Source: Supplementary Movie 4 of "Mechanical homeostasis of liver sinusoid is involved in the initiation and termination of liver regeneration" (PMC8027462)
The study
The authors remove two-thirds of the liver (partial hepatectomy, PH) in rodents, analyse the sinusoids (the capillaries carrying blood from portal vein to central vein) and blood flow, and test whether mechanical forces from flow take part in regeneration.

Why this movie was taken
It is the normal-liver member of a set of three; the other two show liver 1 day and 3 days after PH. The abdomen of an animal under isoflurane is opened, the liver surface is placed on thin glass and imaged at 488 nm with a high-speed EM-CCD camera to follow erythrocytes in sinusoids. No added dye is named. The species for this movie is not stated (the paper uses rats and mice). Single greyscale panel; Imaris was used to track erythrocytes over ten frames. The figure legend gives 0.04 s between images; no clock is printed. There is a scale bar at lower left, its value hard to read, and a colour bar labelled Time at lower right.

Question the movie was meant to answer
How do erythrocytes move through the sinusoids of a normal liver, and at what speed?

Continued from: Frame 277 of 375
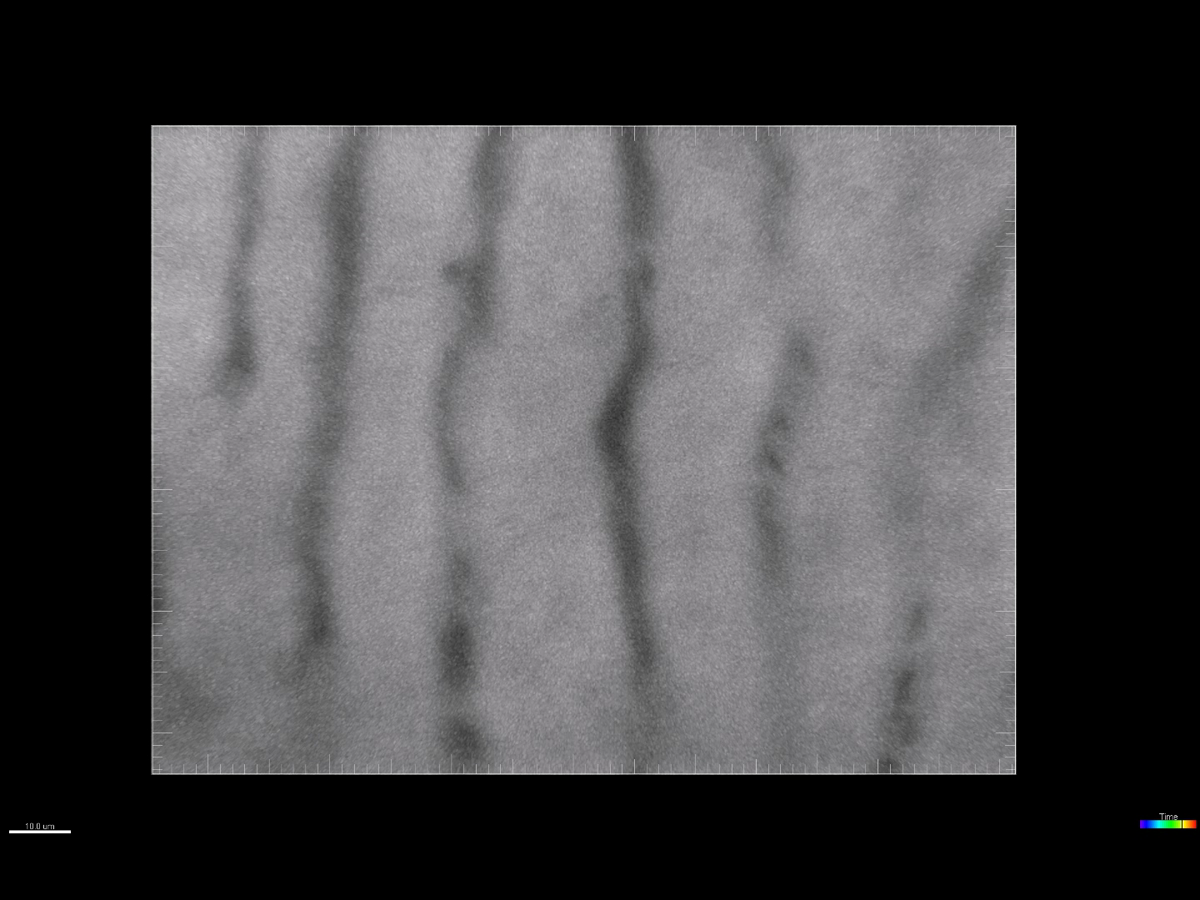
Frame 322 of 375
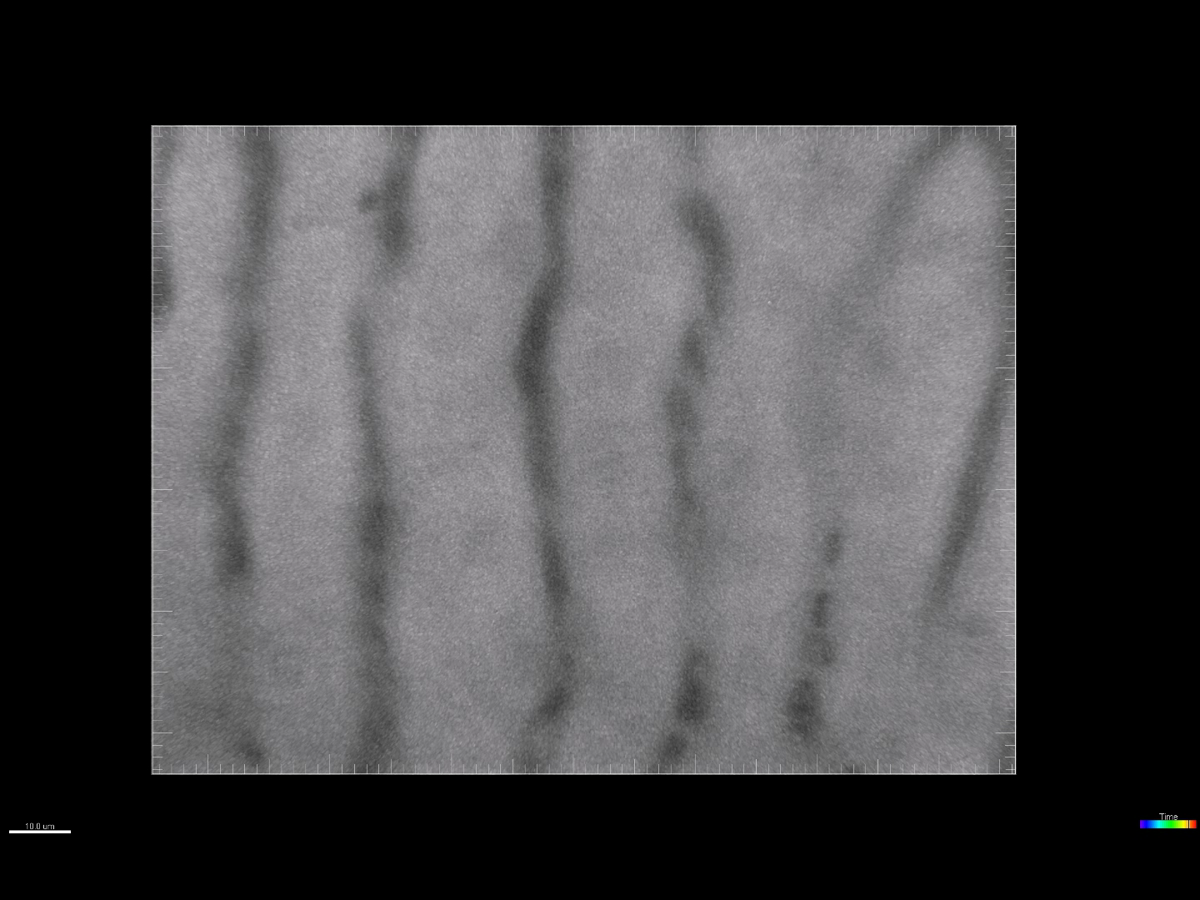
One sinusoid holds a stalled train of erythrocytes while its neighbours stay perfused. In the beaded limb, the leading cell of the chain shifts by no more than about 1 µm against the tissue in 0.6 s, and the cells behind keep their spacing, even though the lobule drifts and then moves about 25 µm in roughly 0.1 s with another breath. The limb's earlier creep has therefore run down to a stop; a local obstruction or balanced pressure at its two ends could explain it.

Next to it, the upstream reach of the neighbouring vessel first holds mostly plasma, yet cells keep appearing partway along and run toward the fork end at about 150–170 µm/s. They must enter from the side, so an out-of-focus branch probably now supplies most of that vessel's cells.

Beside the round body, supply alternates between gapped groups and a continuous column, and the kinked sinusoid's bend pales and darkens again, so both vessels keep exchanging contents.

Between breaths the round body is clearly separate from its sinusoid; the stub returns with the breathing shift, so focus may create the join. Below one blunt start, the lumen continues faintly to another dark patch, favouring a dip out of the focal plane.

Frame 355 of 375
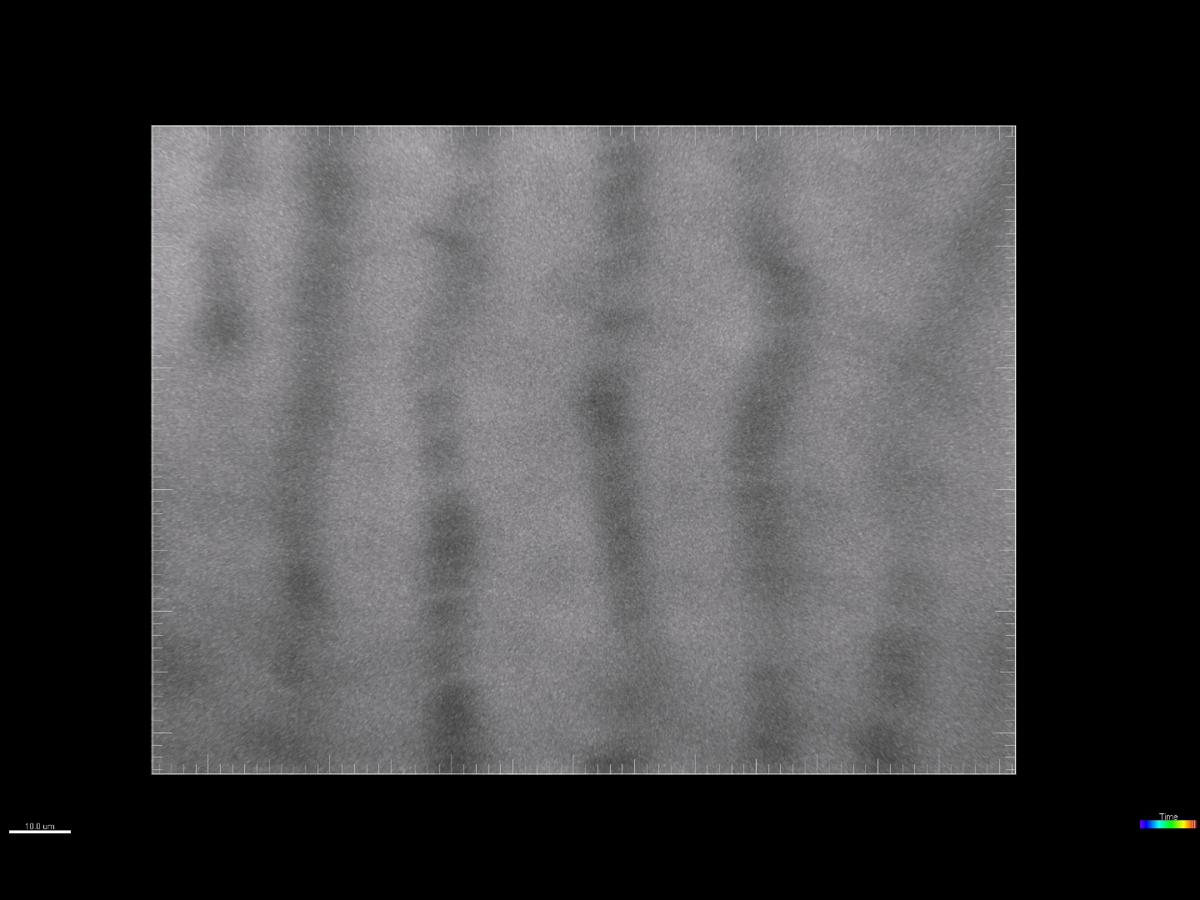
Stasis persists in the beaded limb, and erythrocytes upstream in its neighbour have stalled too, while other sinusoids keep exchanging cells. Over about 0.44 s the leading cell of the chain stays within about 1 µm of its place relative to the tissue, those behind keep their spacing, and no cell enters the pale stretch ahead. In the vessel between the chain and the kinked sinusoid, cells in the upstream reach also barely move, and a plasma gap separates them from a downstream stretch that runs at about 130–150 µm/s. Separate cells there give way to a dense column, so its supply must come in partway along. Each stalled reach lies upstream of a faster inflow, so balanced pressures are a reasonable explanation, although a shared loss of supply would look the same.

The kink darkens and pales within about a tenth of a second, and supply beside the round body again alternates between beads and a column.

The round body joins its sinusoid when cells pass beside it, even with the tissue nearly still, so overlap with passing cells may explain the stub. Finally, probably another breath moves the lobule about 12 µm; the apparent widening is defocus, not dilation.

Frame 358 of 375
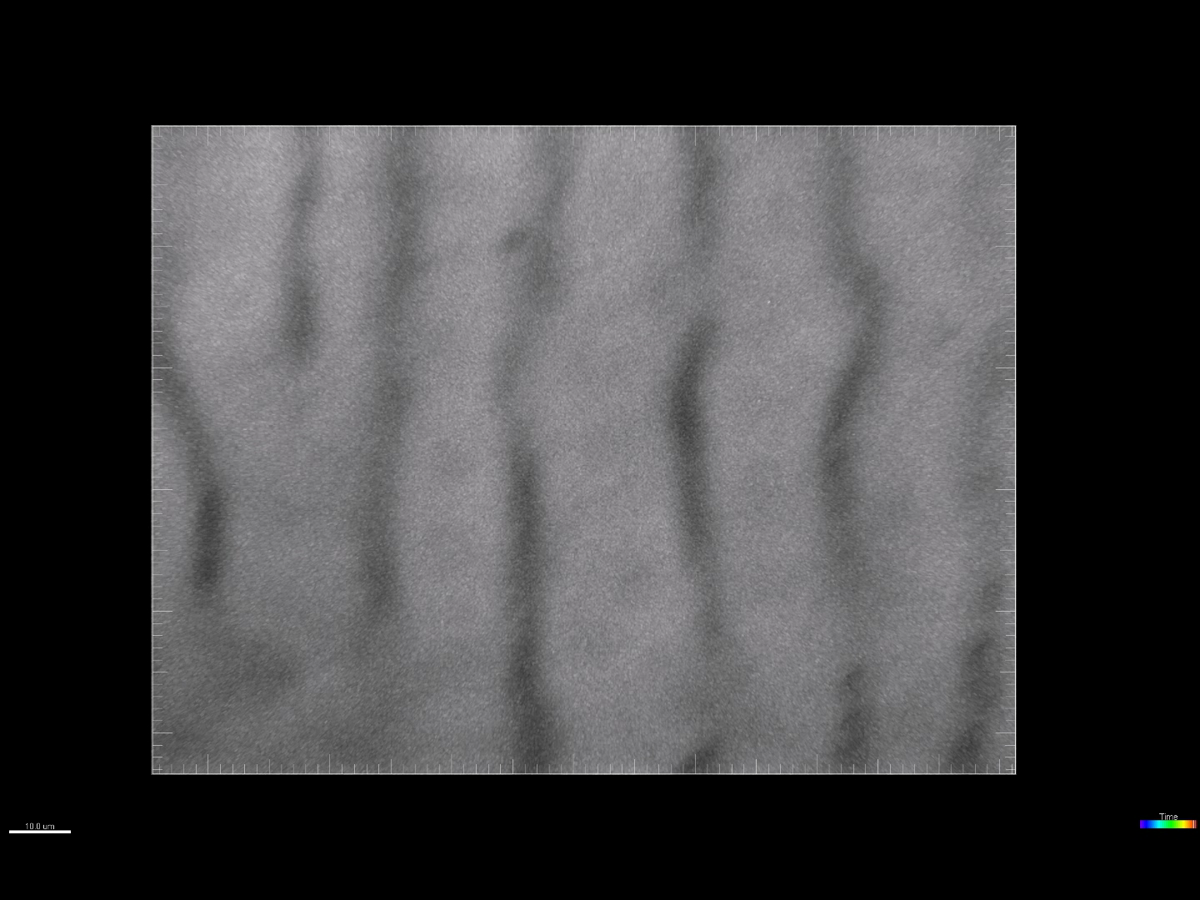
Another breath probably carries the lobule about 13 µm sideways between these two images, while flow stays uneven between neighbouring sinusoids. Hepatocyte bands, vessel bends and the round body all shift together, and as focus returns the lumens look narrower, which is not constriction.

The chain in the beaded limb follows the tissue, its two darkest cells keeping their spacing, so this breath has not freed it so far. Beside the round body, separated groups give way to a long continuous column. Its edge, and that of the train at the neighbouring kink, both lie about 8 µm further along relative to the round body after 0.04 s. If these are the same edges, both vessels carry cells at roughly 200 µm/s, in line with their speeds between breaths, though refocusing makes that uncertain.

The round body now appears as a compact patch at its sinusoid's margin, without settling whether a side branch exists. The shift also exposes a curved, cell-filled sinusoid ending bluntly, through either a gap in cell supply or the lumen leaving focus.

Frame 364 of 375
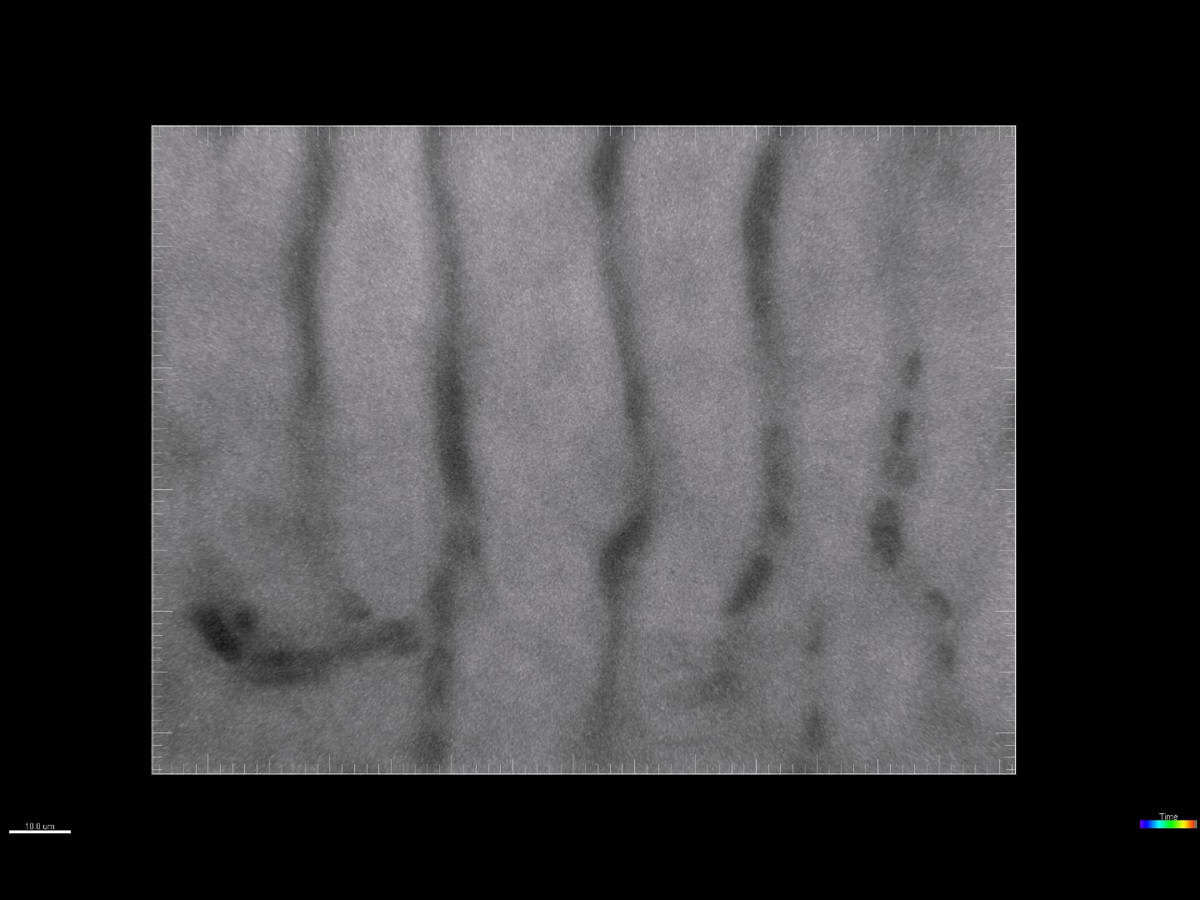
The breath carries the lobule about 38 µm along the sinusoid axis in 0.08 s, so flow speeds are unreliable here, but it again exposes the supply upstream of these vessels. The curved feeder channel, densely filled with erythrocytes, reaches toward the sinusoid that runs past the round body, and its cell column stops just short of it, probably at a plasma gap since the two were seen joined during an earlier breath. The short spur beside it again holds a cell. Its far end points toward the next sinusoid, whose lumen fades out just above. An earlier cell moved down this spur into the junction, so it probably brings cells in, rather than carrying them from the channel to the next sinusoid. No cell can be followed through either junction in this blurred step.

The chain in the beaded limb moves with the tissue, and its cells keep their spacing to within about 1 µm, so even this large displacement has not freed it. As focus sharpens, more cells become visible behind its leaders, including a cluster just above an offset in the vessel. They were probably out of view before, so this is not evidence of new crowding.

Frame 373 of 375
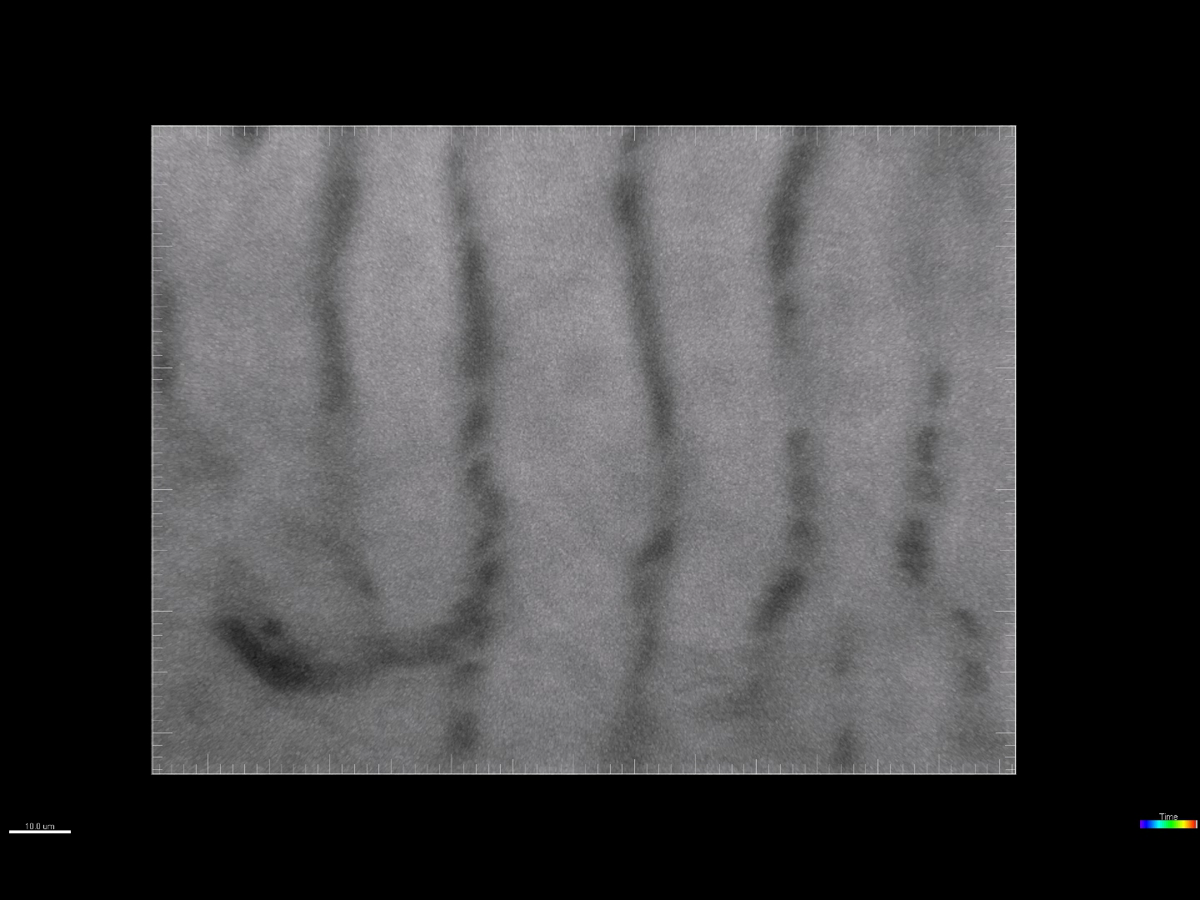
Erythrocytes from the curved channel again join the sinusoid beside it. Its cell column ended just short of the vessel; in the next image, 0.04 s later, it meets the wall line, and by the end it runs unbroken into cells heading toward the fork end. Cells in the channel move at roughly 130–145 µm/s. Meanwhile the spur's cell slides into the same junction at about 60 µm/s and another enters the spur behind it. Below the junction the sinusoid looks sparser, so at least three unequal inflows probably set its fluctuating supply.

The spur leads down from where the next sinusoid fades out of focus, and that sinusoid carries its cells the other way, toward the fork end. A deeper vessel there probably feeds both.

The lobule drifts only about 5 µm. Against the walls, the train ahead of the junction advances at roughly 190 µm/s, and separate cells string out behind it. Beside the stagnant chain, cells in the downstream stretch pull away at about 120 µm/s while those upstream stay within about a micrometre of their places, so plasma fills the stretch between.

The chain keeps its spacing, so its stasis persists.

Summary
Erythrocytes pass through narrow sinusoids between hepatocyte plates, mostly in near single file, as trains separated by paler gaps that are probably plasma. The file holds 125 distinct images, each shown for three frames, so at 0.04 s per image it spans about 5 s. In the main parallel vessels all movement was toward the first fork, whose two limbs both carry blood into it. Portal-to-central flow would explain this, but neither end is visible. Short cross-connections at other angles carry cells between these vessels.

Each sinusoid had its own pace. One limb of the fork ran down gradually: about 40–50 µm/s up to frame 58 (0.8 s), about 20 µm/s by frames 58–100, under 10 µm/s by frames 145–187 (1.9–2.5 s), and no measurable movement from frame 277 to 373 (3.7–5 s). Its neighbour kept flowing, but that vessel's upstream reach had also stalled by frame 322, with cells entering from the side partway along.

Supply fluctuated within tenths of a second, and a curved channel and a short spur both delivered cells into one sinusoid (frames 178–190 and 364–373). Probable breaths about every 0.6 s displaced the lobule by 10–40 µm without visibly freeing the stagnant cells.

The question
Erythrocytes in this normal liver share a main direction but move unevenly, in trains with gaps. Against the vessel walls, the well-perfused sinusoids carried cells at about 80–110 µm/s in the slowest of them and 150–280 µm/s in the others; the slow limb fell from about 50 µm/s to none. For scale, baseline sinusoidal erythrocyte speed in anaesthetised rats has been measured at about 390 µm/s (PMC1550823). Frames 1–31, 43–76, 88–121, 133–169, 229–265 and 277–310 give the most useful tracking; the breaths (around frames 34–43, 79–88, 121–133, 169–178, 214–226, 268–274, 316–322 and 355–364) are dominated by tissue motion. My speeds assume the 10 µm scale bar and that 0.04 s separates distinct images; if it separated file frames instead, they would be three times lower. At 250 µm/s a cell moves about 10 µm between images, so fast columns blur and give only average speeds. One field in one animal, without the post-hepatectomy movies, cannot show how regeneration changes flow.

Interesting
First, a sinusoid can run down to a stop over a few seconds beside perfused ones (frames 1–187, then 277–373). The gradual decline, the unchanged breathing and a second stalled reach in its neighbour make one continuous episode likely. Both stalled reaches lie upstream of a faster inflow, so balanced pressures are plausible; a lodged leukocyte, local constriction or lost upstream supply are not excluded. I am confident of the stasis, not of its cause. Labelling leukocytes, endothelium and plasma, with longer recordings, would separate these.

Second, junctions set fluctuating cell supply: the channel's column and single cells in the spur can be seen entering one sinusoid. Uneven partitioning of cells and plasma could expose neighbouring hepatocytes to different oxygen delivery. I am confident of the inflow, less of its effect. Sparse fluorescent erythrocytes plus a plasma dye, imaged in depth, would measure partitioning.

Third, a round body about 3–4 µm wide kept its place beside one sinusoid from at least frame 16 through frame 358. It could be an erythrocyte lodged in a cross-branch, or a fixed structure; its position is well supported, its identity is not. Endothelial and erythrocyte labels with a focal stack would decide.

